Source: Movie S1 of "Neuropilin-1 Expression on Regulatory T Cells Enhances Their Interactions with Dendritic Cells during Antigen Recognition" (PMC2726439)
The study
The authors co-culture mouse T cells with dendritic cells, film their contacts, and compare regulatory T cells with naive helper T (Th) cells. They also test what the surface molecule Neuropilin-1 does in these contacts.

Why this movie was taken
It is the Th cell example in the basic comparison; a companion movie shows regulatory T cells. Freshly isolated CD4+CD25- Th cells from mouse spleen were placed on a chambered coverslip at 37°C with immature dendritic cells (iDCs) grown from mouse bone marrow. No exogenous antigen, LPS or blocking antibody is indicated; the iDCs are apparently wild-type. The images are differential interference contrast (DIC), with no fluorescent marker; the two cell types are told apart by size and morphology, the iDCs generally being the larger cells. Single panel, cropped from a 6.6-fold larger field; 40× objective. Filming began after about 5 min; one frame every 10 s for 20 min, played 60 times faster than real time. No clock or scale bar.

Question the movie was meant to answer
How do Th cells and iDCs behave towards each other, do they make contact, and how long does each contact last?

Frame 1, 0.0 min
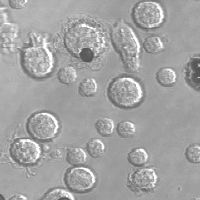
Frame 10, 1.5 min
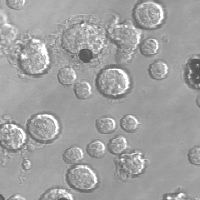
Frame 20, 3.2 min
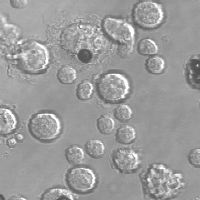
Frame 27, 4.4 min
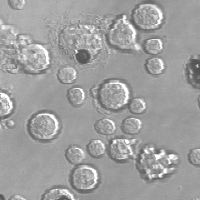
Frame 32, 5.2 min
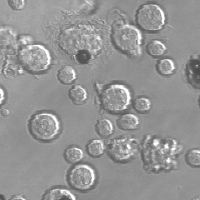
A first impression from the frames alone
The three longest Th-iDC pairings all involve Th cells that hardly move. Seen: the three Th cells with the longest pairings stay near their starting positions for 20 min, while the Th cells that travel have shorter, broken or sliding encounters. The Th cell beneath the large round iDC was already stationary before its lasting pairing began at about 11 min; the iDC came to it, so that contact did not arrest it. Inference: raw dwell time in this assay may partly measure lymphocyte adhesion to glass rather than Th-iDC adhesion. This matters for comparing Th with regulatory T cells, because a difference in glass adhesion could look like a difference in contact time.

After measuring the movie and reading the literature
Some long-contact T cells were already sitting still
In this film one helper T cell was already motionless when a dendritic cell came and stayed beside it, but across nine T cells the still ones did not have more long contacts than the roaming ones, and the idea that sticking to glass sets contact time is untested.

The test that the claim most needs came out against it. Among nine helper T (Th) cells tracked in Movie S1, contacts longer than 400 s occur in 2 of 4 immobile cells and 2 of 5 roaming cells with a 5 px gap rule, and in 1 of 4 and 1 of 5 with 3 px. The tests of mechanism, a non-adhesive coating and imaging of the glass interface, cannot be run on these files.

What is seen is narrower. The three cells named by the first reader do stay put (excursions of 3-6 px for an 18 px cell), while five others move 25-63 px in a steady field. One, above the smooth low iDC, is in contact in all 120 frames. One, under the large round iDC, is still from the first frame; the iDC comes to it at about frame 38 and stays near from frame 67, though a strict rule breaks this into pieces. So 1 of the 3 was shown to stop before contact. The other two begin the film beside an iDC, and for the cell by the veil DIC cannot say whether membranes touch. A fourth equally still cell has no lasting partner until late. Two roaming cells reach 420-510 s by the 5 px rule, although one of these opens by eye part-way.

Examples of little-moving T cells beside iDCs appear among regulatory T cells in S2 and S6, including one that an iDC climbs over. Contact was judged by eye there, some of these cells shift 10-12 px, and one near iDCs in S2 moves 17 px. The remaining films could not be tracked well.

That unactivated T cells rest in place while iDCs roam is a reasonable account of the still cells. Grip on glass is untested. Partial co-movement of still cells with their iDCs (0.50-0.58 in y, 0.13-0.16 in x) hints at some real coupling. The paper's controls also oppose a glass-only account: long contacts fall when the iDC lacks MHC class II or is itself pre-blocked with anti-Neuropilin-1. The MHC II-/- film moves faster overall (4.12 against 1.07-1.97 px/frame), but this is one field with some bulk motion.

The paper draws short and long traces for long and brief contacts (Fig. 1A/B), and says few unactivated T cells moved and iDC grabbing probably dominates. A review gives in vitro immotility as typical, and work on printed spots finds that duration does not follow arrest. What remains is one clear example and an untested assay caution.

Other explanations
1. Chance or definition: with nine cells the 'three longest' depends on the gap rule, and contacts are cut by the start and end of filming. About 60% as the explanation of the ranking itself.
2. Contact-induced stop signal (MHC/TCR, LFA-1): excluded as the cause of U's initial arrest, open for L and V. About 35% for L.
3. Unhealthy or quiescent T cells: no viability marker, not excluded, about 15%.
4. iDC motility sets contact length: S3 (MHC II-/- iDCs) has mean image motion of 4.12 px/frame against 1.07-1.97 in the other five films, and some T cells there sit still while iDCs pass. One field, and no contact durations measured; about 25%.
5. Stage drift or tracking error: excluded for the main movie.

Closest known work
PMC2726439 (source, opened): nearest. Same films; short traces for a long contact, few unactivated T cells move, iDC grabbing makes contacts. Differs: no test of dwell time against mobility.
PMC4629691 (opened, passages): isolated naive T cells are typically immotile in vitro; no glass-adhesion argument about dwell time in the passages read.
PMC5775504 (opened, passages): on printed anti-CD3 spots, duration of interaction does not track positional arrest; human T cells, no DCs. It speaks against assuming that still means long.
PMC6682365 (abstract only): stable naive CD4-DC contacts in lymph nodes depend on ICAM-1.
Left as new: only one worked example (U) of arrest before lasting contact, and an untested caution about the assay.

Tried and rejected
Immobile-versus-mobile count of contacts over 400 s: no association (2/4 v 2/5 at 5 px; 1/4 v 1/5 at 3 px). Drift: rejected. Bulk flow in S3: within-frame coherence 0.37 against 0.22-0.30 in other films and 0.88 for a synthetic shift, with a mean downward flow of 1.18 px/frame, so part of the S3 motion may be bulk. S6 cell a: the tracker gave a net 24 px with NCC down to 0.20; zooms suggest it stays within about 10 px, by eye only. Not run: contact gaps in S2-S6; a Th-versus-Treg mobility comparison. Cannot be run on these files: non-adhesive coating, interference reflection, viability. Searches found no paper stating this confound for this assay; coverage is open PMC titles and abstracts only.

